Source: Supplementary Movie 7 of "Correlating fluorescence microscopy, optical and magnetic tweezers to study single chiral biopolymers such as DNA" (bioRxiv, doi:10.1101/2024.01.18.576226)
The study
The authors build an instrument combining optical tweezers (holding a magnetic bead), rotating magnetic fields (turning that bead) and fluorescence microscopy, and use it to stretch and twist purified DNA molecules lying in the image plane.

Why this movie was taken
It tests work with more than one DNA molecule. There are no cells. Two DNA molecules link a surface-fixed anchor bead (nominally 5 µm, labelled, top) to an optically trapped magnetic bead (nominally 3 µm, labelled "Rotating bead", bottom), which is rotated magnetically. Red arrows in the first frame mark the DNA. Single greyscale panel: SYBR Gold, a dye that intercalates into DNA, excited at 488 nm. Other DNA molecules can be attached to the anchor bead. The printed clock runs from 0.00 to 4.08 s, about 40 ms per frame; some frames are repeated. Scale bar 1 µm. The DNA is probably the roughly 15 kbp lambda-derived construct; rotation rate and direction are not stated for this movie.

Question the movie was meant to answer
Does the arrangement of the two DNA molecules between the beads change while the trapped bead is rotated, and if so, how and where?

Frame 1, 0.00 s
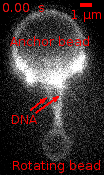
Two double-stranded DNA molecules tether a fixed anchor bead to a magnetic bead, which the optical trap holds in place while the rotating field turns it. SYBR Gold intercalated between base pairs makes the DNA visible, and such dyes generally lengthen and partly unwind the helix. Turning the bead should carry the two attachment points around each other, wrapping the molecules into a braid. Each molecule would also twist internally if it is un-nicked and held by both strands at both ends. In cells, similar intertwining of sister DNAs during replication is resolved by topoisomerases; here no enzyme is present, so only bead rotation or detachment should change how often the molecules cross.

At the start, the tethers form a narrow Y: they leave the anchor bead about a micrometre or less apart and merge into one brighter line before reaching the magnetic bead. They look fairly straight, so they are probably under tension. The merging may mean closely spaced attachments on the smaller bead, or a crossing or braid already present; light microscopy cannot separate these, and one frame cannot show rotation. The intense signal on the anchor's near side probably comes from additional attached DNA, and it hides the exact upper attachment points. The position of the fork is therefore the feature to follow.

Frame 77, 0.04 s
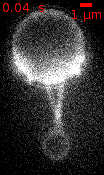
The two DNA molecules keep their Y-shaped arrangement over this 40 ms step, and there is no clear sign that they have wrapped further around each other. Both arms are easier to distinguish now, partly because the arrows no longer cover them: they leave the anchor about 1 µm apart and converge roughly halfway to the magnetic bead. Their straight paths still suggest tension from the trap holding that bead.

Below the junction, the combined SYBR Gold signal stays narrow, then seems to broaden slightly near the magnetic bead. That would fit two molecules crossing and separating again, but it is faint, and the bead's own fluorescent rim could produce it.

The stained DNA along the anchor's near side changes its brightness pattern between frames, probably because DNA held at only one end moves thermally while the stretched tethers are constrained. The bead's near-uniform rim offers no mark to show how far it turned.

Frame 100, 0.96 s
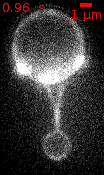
The magnetic bead probably starts turning within this interval, and the two DNA molecules begin to pair over a slightly longer stretch. For about the first half second the bead's rim brightness and the fork both hold steady, with the arms joining about 2.0 µm from the anchor. From roughly 0.6 s the rim starts to swing, brightest at 0.68 and again at 0.96 s, as expected if the bead now tilts or passes through focus as it rotates. Averaged over several frames, the fork then sits nearer the anchor, at about 1.8 µm, the direction that added crossings predict. The shift is small, so it needs to continue to count.

The tether's end at the magnetic bead changes more from frame to frame. The merged SYBR Gold line is bright and narrow at 0.68 s, faint and broad at 0.84–0.88 s, and runs straight into the bead at 0.96 s. Separate attachment points carried around by the bead would look alternately apart and superimposed, though defocus of a tilting bead could contribute.

Along the anchor, DNA patches keep shifting without trend, as expected for loosely held molecules.

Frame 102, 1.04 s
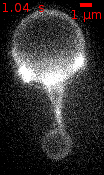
The two DNA molecules stay joined in the same fork, but their shared segment tilts at the magnetic-bead end. It ran straight into the bead at 0.96 s, was fainter and broader just above it at 1.00 s, and now slants to one side of the bead's near pole, with a faint hint of signal on the other side. An off-axis attachment point carried around by a turning bead would swing the tether this way, as the earlier widening suggested. The bead's rim has also dimmed and blurred, so a small wobble or focus change in the trap could contribute. The tilt alone does not show an added crossing.

Nearer the anchor, SYBR Gold signal fills more of the gap between the arms, making the junction less distinct rather than clearly displaced. One bright patch on the anchor shifts toward the tethers over both steps and bulges off the surface, probably loosely attached DNA moving thermally or with local flow.

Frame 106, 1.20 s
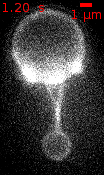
The two DNA molecules straighten again at the magnetic bead, so the tilt at 1.04 s was an excursion and not itself a step in braiding. By 1.08 s their shared segment already ran nearly straight to the bead's near pole, and it is bright and narrow at 1.16–1.20 s while the rim looks sharper. That repeats the narrow phase of 0.68 s about 0.48 s later, a first hint of a rhythm set by bead rotation. Stretched DNA this short should realign within milliseconds, so it probably just follows its attachment points.

The two upper arms also separate again, so the filled gap at 1.04 s was temporary, perhaps from loose DNA or blur. Averaged over several frames, they now meet about 1.7 µm from the anchor, a little nearer than at the start (2.0 µm). The paired stretch is therefore probably lengthening as crossings accumulate. Bead spacing is steady, but wrapping at such shallow angles would shorten the tether by only tens of nanometres.

The anchor's side patches move back and forth, which favours thermal motion of loosely held DNA over steady flow.

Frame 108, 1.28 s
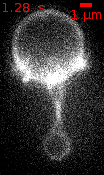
The two DNA molecules now seem to separate again near the magnetic bead, while staying together in the middle. At 1.20 s their shared segment ran as one narrow line to the bead; by 1.24 s its lower end had widened, and now the SYBR Gold signal fades into two faint diverging branches just above the bead. With the fork still open toward the anchor, the tethers resemble a stretched X. That fits attachment points that are apart on both beads, with a crossing or short braid between them, and makes a single shared attachment on the magnetic bead less likely.

This opening follows the narrow phase of 1.16–1.20 s just as the faint, broad phase of 0.84 s followed the narrow one at 0.68 s. The two sequences lie about 0.48 s apart, as expected if each bead turn carries the attachments through the same positions, with the 1.00 s widening a lesser event between them. Two repeats cannot establish a rotation rate, and the rim has dimmed again, so bead wobble or defocus may contribute.

Over these 80 ms the upper fork and bead spacing hardly change. DNA patches on the anchor keep rearranging, probably thermally.

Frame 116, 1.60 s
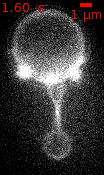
The two DNA molecules complete another cycle at the magnetic-bead end, and their paired stretch has lengthened slightly. Their lower ends look spread at 1.32–1.36 s, draw into a moderately bright line by 1.40–1.44 s, become faint just above the bead at 1.48 s, then brighten and narrow by 1.60 s. The strong narrow phases, at 0.68, 1.16 and now about 1.60 s, are close to 0.48 s apart, with a weaker narrowing between each pair. This strengthens the case for rotation-driven motion, probably one bead turn per 0.48 s. The bead's rim brightens twice per cycle, with an abrupt dimming after 0.96 and again after 1.44 s, so the bead probably tilts or passes through focus as it turns and part of the spread may be blur.

The upper arms separate clearly, and averaged over several frames they meet about 1.6 µm from the anchor, compared with 2.0 µm at the start. Crossings added by the turning bead would push the fork this way.

On the anchor, two flanking DNA patches contract into compact, bulging spots, probably loosely attached molecules recoiling or clustering thermally.

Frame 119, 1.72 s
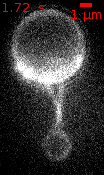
The two DNA molecules leave the narrow phase of their cycle and open again at the magnetic bead. Their shared segment runs bright and narrow to the bead at 1.60 and 1.64 s, the latter 0.48 s after the narrow phase of 1.16 s, and leans slightly by 1.68 s. At 1.72 s its lower end bends to one side and fades into a broader signal just above the bead, as it did at 1.24 s. The same sequence at the same spacing makes random bead wobble an unlikely cause and favours forcing by the rotating field. The rim dims again, so attachment points carried round and bead tilt probably both contribute; 40 ms sampling could also disguise a faster rotation.

The fork does not move measurably in these 120 ms. It stays about 1.6 µm from the anchor, where the preceding cycles had brought it, so the longer pairing is being held and not undone as the bead turns. Bead spacing also holds.

On the anchor, both bulging DNA clusters flatten into a nearly continuous crescent by 1.68 s. Such rapid reversal argues against permanent collapse, and the near-simultaneous change on both flanks hints at a shared cause, perhaps local flow, besides thermal motion.

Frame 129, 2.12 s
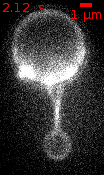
The two DNA molecules now stay paired over a visibly longer stretch, so the turning bead is probably winding them into a braid. Averaged over several frames, the upper arms meet about 1.4 µm from the anchor around 2.04–2.12 s, compared with 1.6 µm near 1.7 s and 2.0 µm at the start. The advance has built up over successive cycles, which favours accumulating crossings over a single change of attachment angle.

The magnetic-bead end goes through a full cycle meanwhile. Its SYBR Gold signal is faint and spread at 1.76–1.88 s, draws together at 1.92 s while the rim is bright, weakens at 1.96–2.00 s as the rim dims abruptly, then becomes one bright, narrow line at 2.12 s. That line comes 0.48 s after the one at 1.64 s, so the large and small openings both belong to the same repeating sequence.

One flanking DNA patch on the anchor spreads along the surface at 2.00 s, then gathers into a compact cluster by 2.12 s, another reversible rearrangement of probably loosely held molecules.

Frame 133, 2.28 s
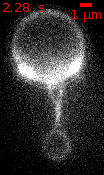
The two DNA molecules open again at the magnetic-bead end, and for a moment their paired region looks shorter. Their shared segment runs narrow into the bead at 2.12 and 2.16 s, begins to fade just above it at 2.20 s and is faint there by 2.24 s. At 2.28 s the arms taper together a little closer to the magnetic bead, then the SYBR Gold signal fades into a faint spread, again resembling a stretched X. The same opening followed the narrow phase of 1.64 s, so this is the next 0.48 s cycle; the rim dims again and blur could contribute.

The lower meeting point is a shift of only about 0.1 µm, no larger than the scatter between frames, and the fork remains well nearer the anchor than at the start. It probably reflects attachment orientation or noise, not lost crossings, because crossings cannot be removed while both molecules stay attached unless the bead turns back.

On one anchor flank, the bright DNA patch moves away from the tether base over successive frames, thinning the central band; probably loosely held molecules are being redistributed by thermal motion or local flow.

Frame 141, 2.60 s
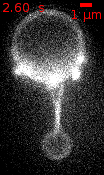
The two DNA molecules again form a long, bright paired line, and the length gained in earlier cycles has been kept. The spread at the magnetic bead closes after 2.32 s, and the shared segment is narrow there by 2.40 s. It weakens at 2.44–2.48 s while the rim dims abruptly, then is brightest and narrowest at 2.60 s, 0.48 s after the matching phase at 2.12 s. Attachment points turning into line probably make this phase look most tightly paired.

The upper arms are open at 2.44 s and converge nearer the anchor at 2.56 and 2.60 s. Averaged over the interval, they meet about 1.4–1.5 µm from the anchor, the same within error as at 2.12 s. The braid therefore seems to pause here, perhaps only because the gain per cycle is close to the scatter. Steady bead spacing does not argue against it, since such shallow wrapping shortens the tether very little.

One caution is that bright DNA gathers at the base of one arm from 2.48 s and partly hides that side of the fork. On the anchor's flanks, one patch briefly sends a thin projection outward, and the other condenses into a bulging spot by 2.60 s, probably loosely held molecules extending and recoiling.

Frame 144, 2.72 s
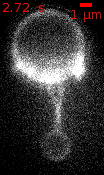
The two DNA molecules show both upper arms again, yet their paired stretch stays longer than at the start. By 2.64 s the arms are distinct, as the bright DNA at the base of one arm draws back; it had probably hidden part of the fork and exaggerated the pairing at 2.60 s. The junction now visible lies about 1.4–1.5 µm from the anchor, little changed since 2.12 s but well short of the midway position it held at first. The accumulated braid therefore survives the reopening seen here.

The shared segment is narrow at 2.64 s, broadens toward the magnetic bead at 2.68 s, and is fainter just above it at 2.72 s while the bead's rim dims. This is the same opening that followed the narrow phases of 1.64 and 2.12 s, so the rotation-driven cycle of about 0.48 s continues, with bead tilt or defocus contributing.

On the anchor, one flanking DNA bulge flattens along the surface by 2.64 s, while two spots opposite merge into an elongated patch, probably further rearrangement of loosely held molecules.

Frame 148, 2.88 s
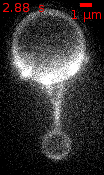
The two DNA molecules keep their fork through this interval, with no further braid growth beyond the scatter. Both arms remain distinct at 2.84 and 2.88 s and meet about 1.5 µm from the anchor, still nearer than the 2.0 µm of the first half second. The crossings wound in earlier are probably retained within the joint segment, where they are too close to count.

The magnetic-bead end passes through the dim part of its cycle: the signal just above the bead stays faint at 2.72–2.80 s, recovers by 2.84 s, and at 2.88 s its lower end looks slightly wide although the rim is sharp. A sharp rim makes defocus alone a poorer explanation for that widening; separated attachments turning into view would fit better, but it is small.

On the anchor, one flanking DNA cluster juts outward at 2.76 s, draws back by 2.84 s and spreads along the surface toward the tethers, while the opposite flank condenses into a spot. Loosely held molecules probably extend and recoil under thermal motion or local flow, unlike the stretched tethers.

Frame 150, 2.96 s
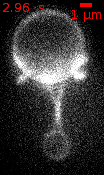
The two DNA molecules open slightly at the magnetic-bead end while staying tightly paired in the middle, the stretched-X arrangement seen before. The bead's rim dims abruptly between 2.88 and 2.92 s, and the lower end is a faint, wider spread by 2.96 s. The same abrupt dimming came at 1.00, 1.48, 1.96 and 2.44 s, so this is the lesser opening of each 0.48 s cycle, between the larger ones such as that of 2.72 s. The rotating field is probably driving it, with tilt or defocus adding to the spread.

The upper arms meet slightly nearer the anchor at 2.92–2.96 s, which would fit braid growth resuming after the pause since about 2.1 s. However, loose DNA drooping over one arm's base at 2.92 s partly hides them, so this step needs to persist.

On the anchor, loosely held DNA on both flanks swings off the surface within 80 ms, one side as a thin projection, the other as a hooked cluster. Such paired movement hints at local flow, perhaps stirred by the turning bead, although independent thermal motion could coincide.

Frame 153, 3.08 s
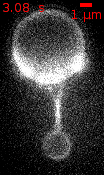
The two DNA molecules close up again at the magnetic bead, and their pairing now starts clearly nearer the anchor. The faint spread of 2.96 s has already narrowed at 3.00 s, flares modestly just above the bead at 3.04 s, and becomes a bright, nearly straight line by 3.08 s, 0.48 s after the matching phase at 2.60 s. The bead's rim sharpens over the same steps, so attachment points turning into line and the bead returning to focus could both contribute.

Both arms can be made out at 3.00 s, but the gap between them fills at 3.04 s and one arm is faint at 3.08 s. Averaged over these frames the fork lies about 1.3 µm from the anchor, compared with about 1.5 µm through 2.4–2.9 s. One dim arm makes any single frame uncertain, but the averaged step fits crossings still being added.

The loosely held DNA on both flanks folds back within about 120 ms into a nearly continuous crescent on the anchor. This paired recoil, following the paired extension, modestly supports a shared flow, though elastic and thermal recoil would look similar.

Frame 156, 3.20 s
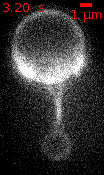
The two DNA molecules go through another opening at the magnetic-bead end while keeping their longer pairing. Their shared segment is narrow at 3.12 s, with only a slight flare at the bead, leans and begins to widen at 3.16 s, and fades into a broad spread by 3.20 s. The equivalent opening came at 2.72 s, 0.48 s earlier, so the rotation-driven cycle continues. The bead's rim fades in step, however, and the SYBR Gold signal also weakens partway up the shared segment. The bead is therefore probably moving out of focus as it turns, carrying the tether end with it, so not all of the spread need be separated attachments.

Both upper arms are distinct again by 3.16 s, and the averaged fork stays about 1.3 µm from the anchor. The higher pairing of 3.08 s was thus not just a dim arm, and it fits a braid that has grown since about 2.9 s.

On the anchor, one flanking DNA cluster flattens at 3.16 s and partly regathers by 3.20 s, as loosely held molecules have done throughout.

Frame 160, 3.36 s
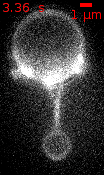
The two DNA molecules draw together again at the magnetic bead, and their longer pairing is maintained. After the 3.20 s spread, the signal just above the bead stays faint at 3.24–3.32 s while the bead's rim recovers from its dim phase. It then runs narrow and straight into a sharper bead by 3.36 s, the weaker of the two narrowings in each 0.48 s cycle. Two openings per cycle could mean that the attachment pair passes side-on twice per bead turn, or that the bead tilts through focus twice.

The arms still form an open fork at 3.28 and 3.32 s, meeting on average about 1.3–1.4 µm from the anchor. By 3.36 s, bright loose DNA bulges over one arm's base and hides it, as at 2.48–2.60 s, so the even longer pairing in that frame is partly apparent. The smaller, averaged advance does not depend on such frames.

On the anchor, one flanking cluster extends a tail outward from 3.28 s while the opposite bulge settles back along the surface. This opposite behaviour weakens the earlier idea of a single flow driving both flanks.

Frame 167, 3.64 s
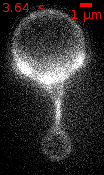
The two DNA molecules reopen to view at the anchor and show that their longer pairing is real, though less extreme than it looked at 3.36 s. The loose DNA over one arm's base draws back, both arms are visible by 3.44–3.48 s, and on average they meet about 1.3 µm from the anchor through 3.64 s, about a third of the way to the magnetic bead, compared with halfway at the start. Crossings wound in by the bead are the likeliest cause.

At the magnetic bead, the rim dims abruptly at 3.40 s, 0.48 s after the same drop at 2.92 s. The lower end looks only slightly wider at 3.44 s, becomes a bright, narrow line at 3.56 s, 0.48 s after 3.08 s, and flares into a faint inverted V by 3.64 s as the rim dims again. The tether's brightest phase and the rim's sudden drop keep a fixed order, as expected if both follow the bead's rotation.

On the anchor, the extended tail recoils by 3.40 s, and the bright clusters flatten into a dimmer crescent by 3.64 s, probably loose DNA spreading or leaving focus.

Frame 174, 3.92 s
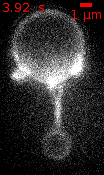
The two DNA molecules complete another opening and closing at the magnetic bead while their paired stretch holds its length. Their shared segment is faint and broad while the bead's rim is dim at 3.68–3.76 s, runs narrow into a sharp rim by 3.80–3.84 s, then weakens at 3.88–3.92 s after an abrupt dimming of the rim. That dimming comes 0.48 s after the one at 3.40 s, so the rotating field is probably still driving the cycle, with bead tilt or defocus accounting for part of the spread.

Both arms are clear at 3.84–3.88 s and meet about 1.3 µm from the anchor, close to their position since about 3.0 s. Growth is slow enough here that one cycle's gain is within the scatter. The still closer pairing suggested at 3.92 s is unreliable, because loose DNA again bulges over one arm's base.

On the anchor, one flanking cluster compacts by 3.88 s and juts outward by 3.92 s, while the opposite one thickens along the surface, probably loosely held molecules extending and gathering independently.

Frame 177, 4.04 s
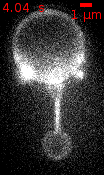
The two DNA molecules close up at the magnetic bead into their brightest, narrowest line so far, and their pairing starts closer to the anchor than before. The spread of 3.92 s has tightened by 3.96 s, flares faintly just above the bead at 4.00 s, and runs directly into it by 4.04 s, 0.48 s after the matching phase at 3.56 s. This is the eighth such phase since 0.68 s, so the rhythm set by bead rotation has held throughout.

Once the loose DNA spreads away from one arm's base, both arms show at 3.96–4.00 s, so the pairing at 3.92 s had been partly a covering effect. Even so, the averaged fork now lies about 1.2 µm from the anchor, compared with 2.0 µm in the first half second. At 4.04 s the gap above it is hazy and attachments turning into line could exaggerate the pairing, but the slow advance across cycles is best explained by added crossings.

On the anchor, one projecting DNA cluster recoils into a compact spot while the opposite one extends off the surface, again favouring independent motion of loosely held molecules.

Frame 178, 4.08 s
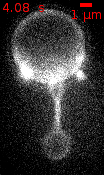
The two DNA molecules end the movie paired over a longer stretch than they began with, most likely because the turning bead wound them into a growing braid. The fork persists, and in this frame the arms are faintly separable and meet a little farther from the anchor than at 4.04 s. Averaged over the last cycle, however, it lies about 1.2–1.3 µm from the anchor, roughly a third of the way to the magnetic bead, compared with 2.0 µm, or halfway, before the cycling began. At the magnetic bead, the SYBR Gold line weakens and broadens slightly as the rim dims, the step that followed each earlier narrow phase of the 0.48 s cycle.

Overall, the arrangement changes in two ways: repeated, reversible opening beside the rotating bead, probably from turning attachments combined with bead tilt or defocus, and a slow advance of the fork toward the anchor. Bead spacing stays steady, as shallow wrapping would shorten the tether very little. Individual crossings are not resolved.

On the anchor, one loose DNA cluster stays extended off the surface, while DNA near the tether base shifts toward one arm.

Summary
Two DNA molecules, stained with intercalated SYBR Gold, link a fixed anchor bead to a trapped magnetic bead. Rotating that bead should wrap the molecules around each other, while tension keeps them straight.

For about the first half second they form a steady fork: two arms leave the anchor about 1 µm apart and join about 2.0 µm away, halfway to the magnetic bead. From about 0.6 s the magnetic bead's rim and the tether end beside it start to cycle every 0.48 s. The tether end is bright and narrow at 0.68, 1.16, 1.64, 2.12, 2.60, 3.08, 3.56 and 4.04 s, and faint or spread between, for example at 1.28, 2.72 and 3.20 s. The rim brightens twice per cycle, which gave shorter, 0.24 s intervals. Meanwhile the fork moves gradually toward the anchor: about 1.7 µm from it near 1.2 s, 1.4 µm near 2.1 s, little change until about 2.9 s, and about 1.2–1.3 µm at the end. Bead spacing stays constant.

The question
Yes. The arrangement changes in two ways. The main lasting change is in the middle and toward the anchor: the arms shorten and the paired stretch lengthens, its upper end advancing by about 0.75 µm. This exceeds frame-to-frame scatter and remains when frames with loose DNA over an arm's base are left out. The narrow paired part roughly doubles, from about 1 to 2 µm, though its lower end is less certain because of the bead's rim. Growth of a braid by bead rotation is the best explanation. The arms also lie slightly closer together beside the anchor by the end, so a small shift there may contribute. Second, beside the magnetic bead the molecules open and close reversibly (spread at 1.28 and 3.20 s, narrow at 2.60 s), probably as off-axis attachments turn, with bead tilt or defocus adding to it. The bead carries no mark and individual crossings are not resolved, so turns are inferred from the rhythm. Whether the first paired stretch was already a braid is unknown: one shallow crossing could look similar.

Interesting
1. The tether end repeats every 0.48 s, but the rim brightens about twice in that time. One bead turn per 0.48 s, with the bead tilting through focus twice per turn, would do this. I am confident of the rhythm, less so of the cause, and 40 ms sampling could alias faster motion. A marked bead and faster imaging would test it.

2. If each cycle is one turn, about seven turns advance the upper fork by roughly 0.1 µm each. In hand-wound DNA braids the pitch was about 50 nm per turn at near-right-angle crossings and longer at shallower angles (PMC3322154), so a braid from this narrow fork is plausible. This is an estimate, as force is not shown. Counting turns at known force, then reversing rotation to see whether the fork retreats, would test it.

3. Rim cycling and fork movement both begin after about half a second of stillness. This may be the moment rotation was switched on, which would make the first frames a built-in control. A recording of the coil current would settle it.

